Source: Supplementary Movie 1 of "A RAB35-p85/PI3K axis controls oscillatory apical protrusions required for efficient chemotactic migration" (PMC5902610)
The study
The authors study circular dorsal ruffles (CDRs), actin-rich, ring-shaped protrusions on the upper surface of cells treated with growth factors. They test which RAB GTPases affect CDRs, and how CDRs relate to macropinocytosis (bulk uptake of fluid) and to directed migration.

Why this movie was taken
It is part of the basic description of CDRs in mouse embryonic fibroblasts (MEFs). No gene silencing or overexpression is stated for these cells. They were serum starved for 2 h and stimulated with PDGF (20 ng/ml). It is a single panel of differential interference contrast (DIC) images in grey, with no fluorescent marker. Images were taken every 20 s for 40 min (120 frames). The printed clock runs from 00:00 to 00:39, apparently hours:minutes. Whether PDGF was added before or at the first frame is not stated. A white box drawn by the authors, present in the last frame, marks a region of interest. Scale bar 50 µm.

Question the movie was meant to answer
What happens on the dorsal surface of fibroblasts after PDGF, where and when, and is there any visible sign of fluid uptake there?

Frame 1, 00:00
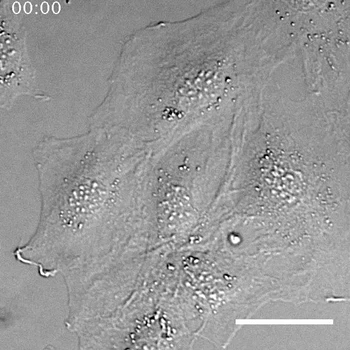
These are mouse embryonic fibroblasts, broad, thin cells that overlap their neighbours. PDGF binds receptor tyrosine kinases on their surface; in other work this activates PI3K and Rac, and Arp2/3-driven branched actin then pushes membrane up, either as ruffles at the cell margin or as closed rings on the dorsal surface. Such rings typically form within minutes, contract and disappear, and can leave macropinosomes, large fluid-filled vesicles. The movie asks whether and where this happens here. DIC reads gradients in optical path, so it can show membrane folds and vesicles but cannot identify actin or prove that a vesicle holds outside fluid.

At this moment the dorsal surfaces are largely quiet, as expected soon after starvation: no cell carries a ring, and the flat lamellae show only faint linear ridges, probably stress fibres or overlapping cell borders. Most free margins are thin and smooth, but the leftmost spread cell already raises a thick fold at one corner, a peripheral ruffle that could be residual activity or an early PDGF response. The oval groups of rounded bodies are probably nuclei with chromocentres and nucleoli. The small refractile granules around them, likely lipid droplets or endolysosomes, predate any ring, so they are the baseline against which new vesicles must be judged.

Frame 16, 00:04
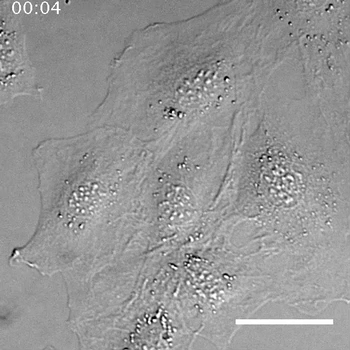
The cells are still at the stage of remodelling their margins, and no circular dorsal ruffle has formed by 4 min. In the leftmost cell, the corner fold shortens and shifts into a compact ruffle at the tip, which pokes slightly outward. The upper cell raises small new folds along its previously smooth left margin. Both fit local, short-lived bursts of branched-actin assembly, with Rac a likely driver, but without an unstimulated comparison they cannot be assigned to PDGF.

The cell on the right shows gradually deeper shading beside its nucleus, which may mean it is thickening there, perhaps by contraction. The faint oval outline in the lamella below it neither rises nor closes, so it is more likely an overlapping cell border than a nascent ring. The granules mostly jostle in place, and no new large vesicle appears; the refractile body that drifted across cell borders and left was floating debris, not a macropinosome.

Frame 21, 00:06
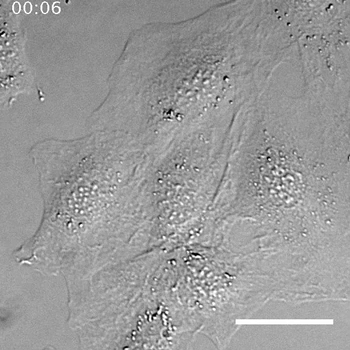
The cells are turning over their marginal protrusions, and still no circular dorsal ruffle has formed by 6 min. In the upper cell, the small folds along the left margin flatten back into a smooth edge. The cell at lower right folds back a thin, scalloped lip, which shows briefly as a thick ridge before the margin straightens. The leftmost cell's corner ruffle breaks into smaller folds and draws slightly inward, while its neighbour at the far left bunches its tip into a refractile knob. Such short-lived folds probably form when lamellipodia fail to hold their adhesions and are carried rearward as their branched actin disassembles.

The ridge between the central and lower cells sharpens, but nuclei and granules across the field change texture at the same moment, so a small focus shift probably explains this and the apparent extra granules. The oval outline persists without contracting, again favouring an overlapping border. No new large vesicle gives evidence of fluid uptake.

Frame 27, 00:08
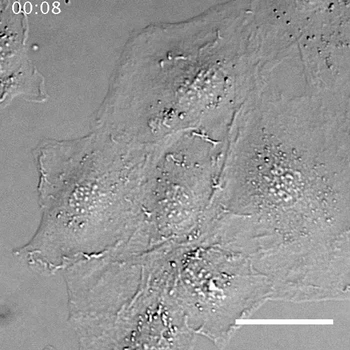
The fibroblasts now ruffle almost in synchrony: within about two minutes, folds rise across several cells, on their dorsal surfaces as well as at margins. Such shared timing suggests a common trigger, most simply PDGF signalling through PI3K and Rac to branched actin, though the addition time is unknown and actin is unlabelled.

In the central cell, a short ridge above the nucleus lengthens into an arc and thickens, while separate folds rise along its right side. This open arc could be a nascent circular ruffle or a ruffling edge overlapping a neighbour; no ring has closed. Left of this nucleus, a thin wavy fold branches, moves toward the nucleus and shrinks to a refractile knot, fitting inward collapse. The upper cell raises fragmented ridges beside its nucleus, the leftmost cell ruffles along two margins, and the far-left cell extends a thin lamella.

The lower cell raises folds over its nucleus for about a minute before they gather into a bright knot. The knot is therefore probably a bunched dorsal ruffle, and nothing yet shows that it holds a vesicle. The oval outline has largely faded, so it was probably a movable border.

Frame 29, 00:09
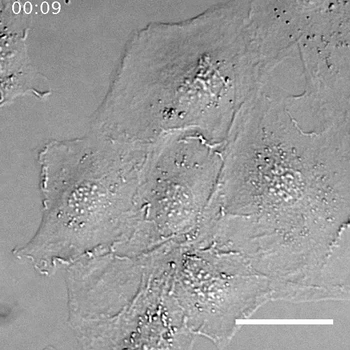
The fibroblasts are replacing their dorsal folds within tens of seconds, and the wave of ruffling now reaches the right-hand cell. On its flat lamella, above the nucleus, a faint curve sharpens into an open arc with a shorter curved fold nearby, while a beaded ruffle rises along its lower right edge. The arc is a candidate for an early circular ruffle, probably built by new branched actin, but it has not closed.

In the upper cell, the ridges beside the nucleus vanish as rough folds gather over the nucleus, suggesting inward movement and collapse, although separate new folds could look the same. The central cell keeps its upper arc and gains a segment at its right end, but loses its small curl. Its left-hand knot lengthens again, so my earlier reading of inward collapse was premature.

The far-left cell's thin lamella folds into a compact tip. The lower cell loses the bright knot over its nucleus within about 20 s, as a collapsing ruffle would, and leaves no obvious vesicle there. No new lasting vesicle indicates fluid uptake.

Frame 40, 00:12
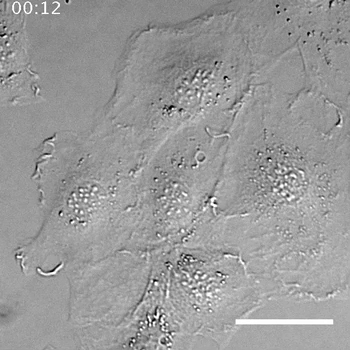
The central cell completes the first clear sequence from dorsal ruffle to possible fluid uptake. Its arc thickens into a continuous ridge, shortens, moves toward the nucleus and curls into a nearly closed ring. Within about a minute the ring crumples into a knot, and by 12 min a round, clear-centred body about 5 µm across lies there. This fits a circular dorsal ruffle closing over fluid to form a macropinosome, and makes a mere ruffling border less likely. Actin assembly probably builds the wall. In other PDGF-treated MEFs such rings form and close without myosin II activity (PMC3080874), so a moving front of actin assembly and disassembly may draw it in; DIC cannot show this, or prove that the vesicle has sealed.

The upper cell's folds gather into a loop, then a knob that vanishes without an obvious large vesicle, supporting my inward-collapse reading and suggesting that not every ruffle yields one.

The right-hand cell now carries separated arcs around a broader patch of lamella, possibly an incomplete larger ring, and its lower beaded margin lies farther out. The leftmost cell continues to raise marginal ruffles.

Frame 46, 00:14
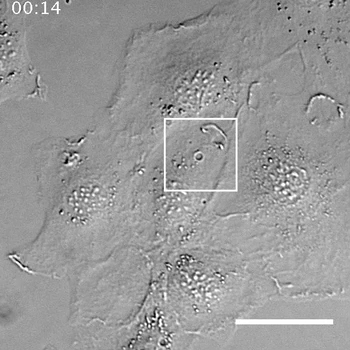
The central cell keeps the round, clear-centred body where its first ring collapsed. It has stayed put at about 5 µm for some two minutes while nearby folds came and went. This favours a macropinosome over an open membrane cup, although sealing remains unproven. Beside it, the same cell raises a second ruffle, as a V-shaped fold near the border thickens into an arc open toward the vesicle. The dorsal cortex there can evidently restart assembly quickly, perhaps through locally persisting PI3K and Rac signalling. The knot lower on its right side collapses to a compact body of about 2 µm that has lasted more than a minute, perhaps a small vesicle, though a dense granule could look the same.

The right-hand cell draws its scattered arcs into a thicker, still broken ring, narrowing from roughly 27 to 19 µm, which strengthens my reading of a contracting circular ruffle. Another curved fold rises on the lamella beside the upper cell, its ends bending inward.

The leftmost cell gathers its marginal ruffles into a thick ridge that travels inward and crumples near the nucleus. Thin lamella remains outside it, so the ruffle moved over the dorsal surface rather than the whole margin retracting. Whether vesicles lie within that knot is unclear.

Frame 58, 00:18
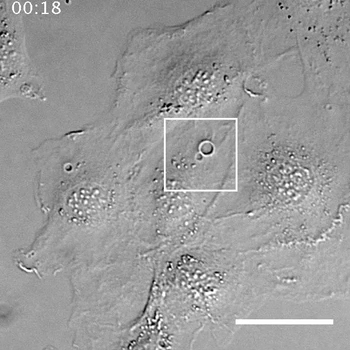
The central cell completes its second cycle from ruffle to vesicle, and far more clearly than the first. Its arc closes into a narrow loop, rounds into a teardrop with a tail, and by 17 min is a smooth circle about 8 µm across. The cell then moves this body toward the nucleus until it touches the older one. Rounding and coherent movement favour a sealed macropinosome, the folded actin wall probably having disassembled, though DIC cannot prove sealing. The older body narrows from about 5 to 4 µm; macropinosomes elsewhere shrink as they lose ions and water (PMC9203271). Contact alone does not show fusion.

The leftmost cell's crumpled ruffle resolves into a persistent round body of 4–5 µm, answering the earlier uncertainty. The right-hand cell's ring contracts to a knot within about two minutes, leaving only a small, faint round body, so vesicle size does not simply follow ring size.

On the lamella beside the upper cell, the curved fold extends within about a minute into a nearly complete ring some 15 µm across, a second broad circular ruffle. It keeps that size for about two minutes with small gaps in its wall, then breaks and narrows to a short, bent fold without any visible vesicle.

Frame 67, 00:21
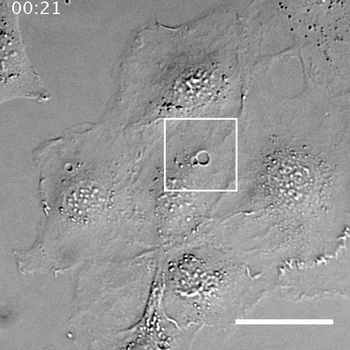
The central cell is now handling its two vesicles rather than making new ones. No ruffle rises beside them, and the larger body, still about 8 µm wide, slides 5-6 µm toward the nucleus while keeping contact with the smaller one. Both outlines stay distinct, so they have not fused. Several minutes of persistence and shared movement strengthen the case for sealed macropinosomes, perhaps carried by microtubule motors or cortical flow. The leftmost cell's vesicle also persists, though it hardly moves.

Elsewhere ruffling continues without clear uptake. The broken ring beside the upper cell crumples into a small tuft and is gone within about 80 s, leaving no obvious large vesicle. The right-hand cell moves its beaded ridge outward by roughly 11 µm. Flat lamella and a free margin already lie beyond it, so it is probably a dorsal ruffle travelling toward the edge on new branched actin rather than the edge itself; a hook at its end breaks up before closing. The lower cell raises folds over its nucleus, and the leftmost cell's corner ruffle flattens into a thin lip. Ruffling thus continues in neighbouring cells after the central cell's dorsal ruffles have ended.

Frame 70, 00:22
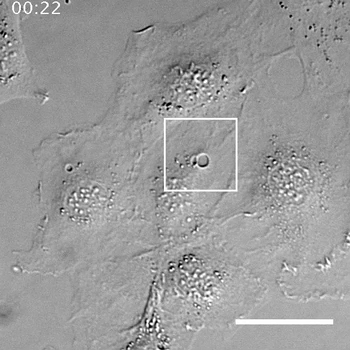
The right-hand cell is breaking up its beaded ridge while a thin lamella stays extended beyond it. Within a minute the continuous ridge separates into two crumpled knots that barely advance, and a scalloped margin about 15 µm ahead becomes clearer and curves back to join the ridge's end. This supports a dorsal ruffle lying behind the true leading edge. Branched actin may be disassembling along the ridge while assembly continues at the outer margin. The nearby hook is gone within 20 s, leaving no obvious vesicle.

The upper cell flattens one fold at its top margin and raises another at the adjacent corner, and the lower cell's nuclear folds fade.

The central cell's two vesicles remain distinct, with the larger creeping another 1–2 µm toward the nucleus, so retention continues without fusion. The leftmost cell also keeps its vesicle; the bright knob at its lower corner is debris that drifted there, not a ruffle.

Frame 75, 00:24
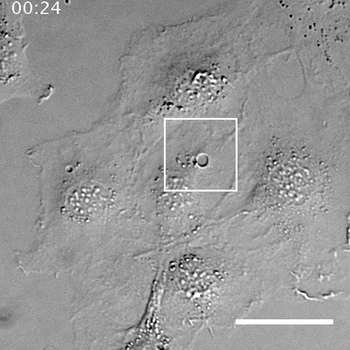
The upper cell is gathering another dorsal ruffle over its nucleus. Scattered folds at the upper nuclear edge condense within about a minute into a curled knob, which opens into a thick arc roughly 10 µm across. It is not closed, so it is only a candidate circular ruffle. The lower cell also raises a ridge over its nucleus that breaks up within a minute, so its earlier fading was only a pause. Branched-actin assembly evidently still restarts locally.

The right-hand cell loses most of its inner knots while its outer scalloped margin thickens into a ridge and draws in at one end. The lamella is probably folding back, perhaps where adhesion fails. The leftmost cell's upper corner instead pushes out about 3 µm.

The central cell's large vesicle stays in place at 7–8 µm. The smaller one has lost its clear centre and become a compact dark body of 2–3 µm against the larger rim. It keeps its place beside the larger vesicle without a break, so shrinkage probably explains the change better than fusion, although neighbouring granules crowd the spot.

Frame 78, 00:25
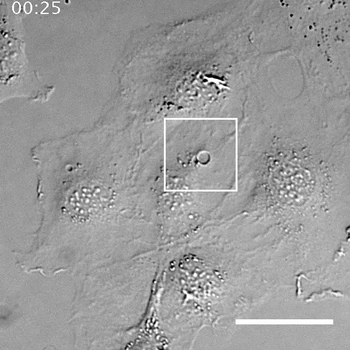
The upper cell fails to turn its latest dorsal ruffle into a ring. Within about a minute the arc over its nucleus uncurls and lengthens toward the nucleus's right edge, becoming a nearly straight, doubled ridge 12–14 µm long. This weakens my reading of it as a candidate circular ruffle. Branched actin is probably still assembling along the fold, but its ends diverge instead of meeting, so it has no enclosed cup to pinch off.

The margins keep remodelling. The right-hand cell breaks its outer ridge at a corner, leaving two folds at right angles, and the inner knots are gone. The leftmost cell draws its upper corner back about 3 µm, undoing the recent push, and raises short folds along its left and lower edges. The far-left cell spreads its compact tip into a looser ruffle.

The central cell keeps its large vesicle at 7–8 µm but lets it drift about 1.5 µm back from the nucleus, so transport is not simply one-way. The small dark body moves with it, as the shrunken older vesicle would if the two were docked but not fused. The leftmost cell's vesicle also persists.

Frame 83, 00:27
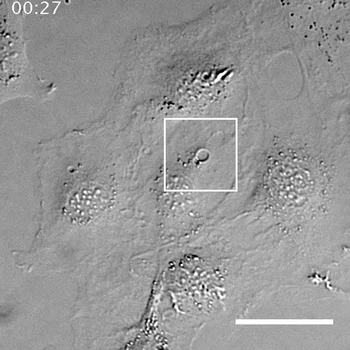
The upper cell keeps remodelling its dorsal ruffle without closing it. The doubled ridge fuses into one thick, straight fold for about 40 s, then shortens, kinks and ends as paired oblique folds at the same nuclear edge. Branched actin is probably being lost along one part of the fold while it assembles along another, so the site stays active with no cup forming. A fold at this cell's top margin comes and goes within a minute.

The right-hand cell links its two right-angled folds into a wavy, open loop, which crumples in 20-40 s into a branched knot about 10 µm away. No clear vesicle emerges, so this looks like ruffle collapse rather than uptake. The lower cell renews short folds around its nucleus, while the leftmost cell loses its left and lower folds.

The central cell's vesicle stays at about 7 µm with a small dark body attached, and the leftmost cell's also persists. Retention thus outlasts many ruffle cycles. A faint curved fold near the central cell's border may be a new ruffle starting.

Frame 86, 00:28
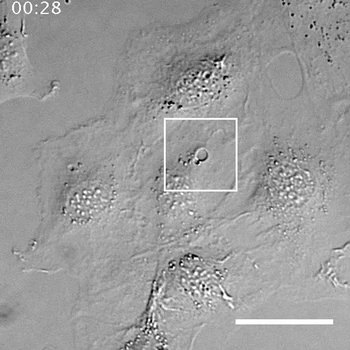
The right-hand cell reopens the ruffle that I had read as collapsed. Within about 40 s its branched knot loosens into a beaded, scalloped arc about 20 µm long, open toward the cell's outer side and partly out of view. The knot was therefore a temporary crumpling; renewed branched-actin assembly probably spread the fold again, but closure cannot be judged.

The upper cell instead dismantles its paired oblique folds, which shorten and break up to leave a small forked fold at the nuclear corner, with no clear new vesicle. The lower cell's fold left of its nucleus fades while others rise on the right side, again showing ruffling sites switching within one cell. The leftmost cell folds up a thin lip near its lower corner, and the far-left cell's tip lengthens and bends.

The central cell keeps its vesicle at about 7 µm, with the dark body attached. The faint curve near its border persists without rising, so a new ruffle there is not supported yet.

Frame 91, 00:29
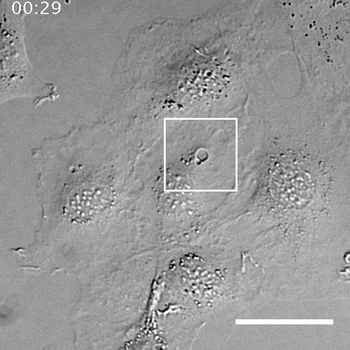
The right-hand cell now contracts the ruffle it had reopened. Over about 100 s its scalloped arc draws together and curls, leaving a small, round, clear-centred body about 5 µm across beside a remaining knot. This may be another cup closing or a new macropinosome, but it lies partly out of view and has not yet shown persistence.

The upper cell instead extends its forked fold along the nuclear edge to about 13 µm within 40 s, then breaks it up, leaving a small V-shaped fold farther along. Branched-actin assembly probably shifted along this edge without enclosing a cup. The lower cell repeats this switching: folds right of its nucleus fade while a thick one gathers on the left. A V-shaped fold also rises on the lamella to its upper right.

The leftmost cell's upper margin thickens into a ridge, then becomes scalloped as its corner pushes out 1–2 µm. The central vesicle and its attached dark body are unchanged, and the faint curve near the border still does not rise.

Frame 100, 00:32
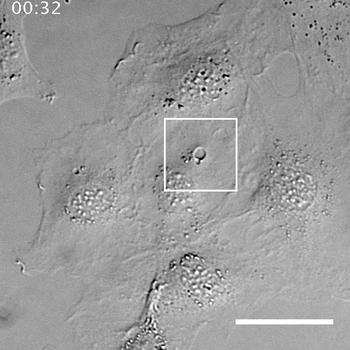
The upper cell now shifts its ruffling from the nucleus to its margins, and no new uptake is evident in the field. It loses the V-shaped fold at its nuclear edge, then raises a thick ridge along its top margin that runs sideways for about 100 s, leaving a smoother edge drawn in by perhaps 3 µm. Further folds appear down its left margin, so branched-actin assembly is probably spreading along the edge as lamella folds back.

The V-shaped fold near the lower cell curls, crumples and fades within about two minutes, leaving at most tiny granules. The thick fold left of that cell's nucleus shifts to the cell border and breaks up.

The right-hand cell's clear-centred body disappears from view within about 40 s. I can no longer count it as a new macropinosome, although it may have left the field.

The leftmost cell joins its lower-corner folds into a hook that shrinks to a small fold. The central vesicle persists at about 7 µm with its dark body, so retention still outlasts local ruffling.

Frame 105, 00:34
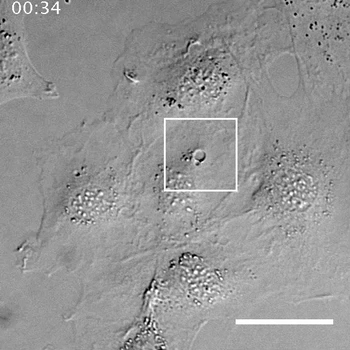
The upper cell now draws its marginal folds onto the dorsal surface. Within about 60 s, the two folds on its left margin join, shorten and hook over. They then compact into a knot of about 8 µm that lies inside the edge, with thin lamella outside it. Branched actin probably keeps extending the margin while the folded membrane is drawn inward. No clear-centred vesicle shows yet, but this is a candidate cup to follow.

At the upper edge of its nucleus, the same cell raises a beaded fold that thickens into an open arc, then contracts within 20–40 s to a hook nearer the nucleus without closing.

The leftmost cell lengthens its lower-corner fold, then breaks it into a looser cluster, and a ridge toward the lower right rises and fades within about a minute.

The central cell's vesicle, near 7 µm, persists. So does the leftmost cell's, which has narrowed from about 5 to 3–4 µm since it formed, so both are retained while the smaller one slowly loses volume.

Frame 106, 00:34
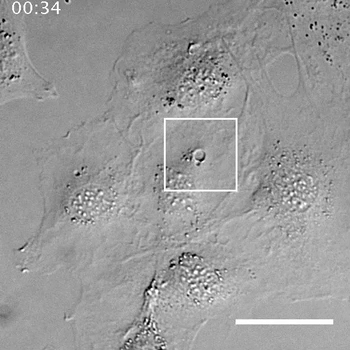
The upper cell dismantles the candidate cup near its left margin within the same clock minute. The compact knot loses its sharp folds, leaving a low, granular patch and perhaps a faint loop about 4 µm across, too weak to call a vesicle. Branched actin probably disassembled before the folds could seal, although a small or out-of-focus vesicle could be missed. Outside the patch, the thin margin stays extended and its outline sharpens, supporting my reading that the folded membrane lay inside the edge.

At its nucleus, the same cell tightens the hook from about 9 to 6 µm. It remains open on one side, so it is a new candidate cup.

The leftmost cell splits its loose corner cluster into two small folds at the tip's edges, while the far-left cell flattens its tip. The central vesicle holds at about 7 µm with its dark body attached, so retention again outlasts a nearby ruffle.

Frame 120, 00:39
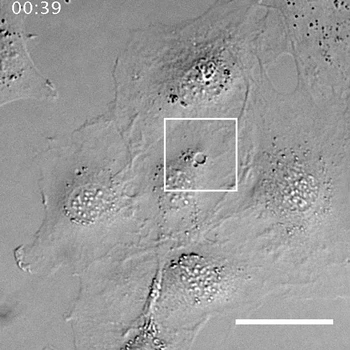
The upper cell contracts one more broad dorsal ruffle, so dorsal activity outlasts the central cell's rings by some 20 min. Its small hook disappears within a minute; from about 35 min, folds appear along the opposite nuclear edge. By 37 min they span nearly 28 µm, then gather within a minute into a curved fold of 13–15 µm over the nucleus. By the end this has moved farther inward and tightened to a U of about 7 µm, still open on one side. Branched actin probably raised the folds and its front then moved inward, but no clear vesicle is distinguishable among the granules.

Near this cell's left margin, the faint loop condenses to a round body of 2–3 µm that persists for several minutes, so the collapsed cup there may have left a small macropinosome after all. The leftmost cell's corner ruffle rises and fades repeatedly, while its vesicle persists.

The central vesicle, now 6–7 µm, creeps about 1 µm toward the nucleus, and the dark body shifts around its rim without merging. Its origin in a closing ruffle and its 20 min persistence strongly suggest macropinocytosis, but a fluid tracer would be needed to prove uptake.

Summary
PDGF-treated fibroblasts fold up their plasma membrane, probably by Rac- and Arp2/3-driven branched-actin assembly, then draw the folds inward. In other PDGF-treated MEFs circular ruffles do not need myosin II (PMC3080874), so moving fronts of actin assembly may close them. Until about 6 min, activity was mostly small marginal folds. By 7–8 min, several cells raised dorsal ruffles almost together. In the central cell, one arc curled into a nearly closed ring and left a clear-centred vesicle of about 5 µm by 12 min. A second arc beside it closed and rounded into an 8 µm vesicle by 17 min. Meanwhile the right-hand cell contracted a broken ring from about 27 µm to a knot by 16 min, and the leftmost cell's inward-moving ruffle left a 4–5 µm vesicle. A further ring of about 15 µm beside the upper cell, nearly complete at 15–17 min, crumpled by 20 min without a visible vesicle. From about 21 min, ruffles mostly opened, kinked or crumpled without obvious large vesicles, although the upper cell still contracted broad folds at 37–39 min. The central vesicle slid toward the nucleus until about 23 min, drifted back about 3 µm, then crept in again, narrowing to 6–7 µm by 39 min.

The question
The movie answers partly. Dorsal folds arise mainly from 7–8 min, over lamella and near nuclei; a few become ring-like, contract and vanish within minutes while margins keep ruffling. Fluid uptake has good morphological support: the central cell's two closing ruffles each leave a round, lasting vesicle in the region the authors boxed. In the paper's movie of local PDGF delivery, another MEF's ring likewise contracts to a knot in about 2 min and leaves several small bright bodies at that spot. Without a fluid tracer, sealing and contents remain unproven. Without an actin marker, known PDGF addition time or unstimulated control here, neither the fold composition nor PDGF dependence can be established.

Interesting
The central cell made two vesicles at nearly the same site within about 10 min, then stopped ruffling there while other cells continued. Circular ruffles elsewhere can refire at one site after 1–6 min (PMC4289068), so repetition is plausible; why it stopped is a guess, perhaps fading PI3K signalling or limited actin or membrane. PIP3 and Rac biosensors with repeated local PDGF pulses would test it.

Vesicle size did not follow ring size: the right-hand cell's 27 µm ring left only a small, faint body, and the 15 µm ring left none visible. In macrophages, cups that look closed fall back if PI3K is blocked (PMC8355319), so sealing may matter more than diameter. Confidence is moderate, from few events and one focal plane; fast 3D imaging of membrane, PIP3 and dextran in many cells would test it.

Vesicles shrank at different rates without obvious fusion. The older central one narrowed from 5 µm to a dark body of 2–3 µm that can be followed, still attached to its neighbour, to the end. The large one lost roughly 40% of its volume if spherical, and the leftmost cell's narrowed from about 5 to 3–4 µm. Volume loss requires water to leave, driven by ion efflux in macrophages (PMC9203271). Shrinkage is well supported, its mechanism here unknown; dextran, RAB5/RAB7 and LAMP1 imaging with ion-channel or PIKfyve inhibition would help.

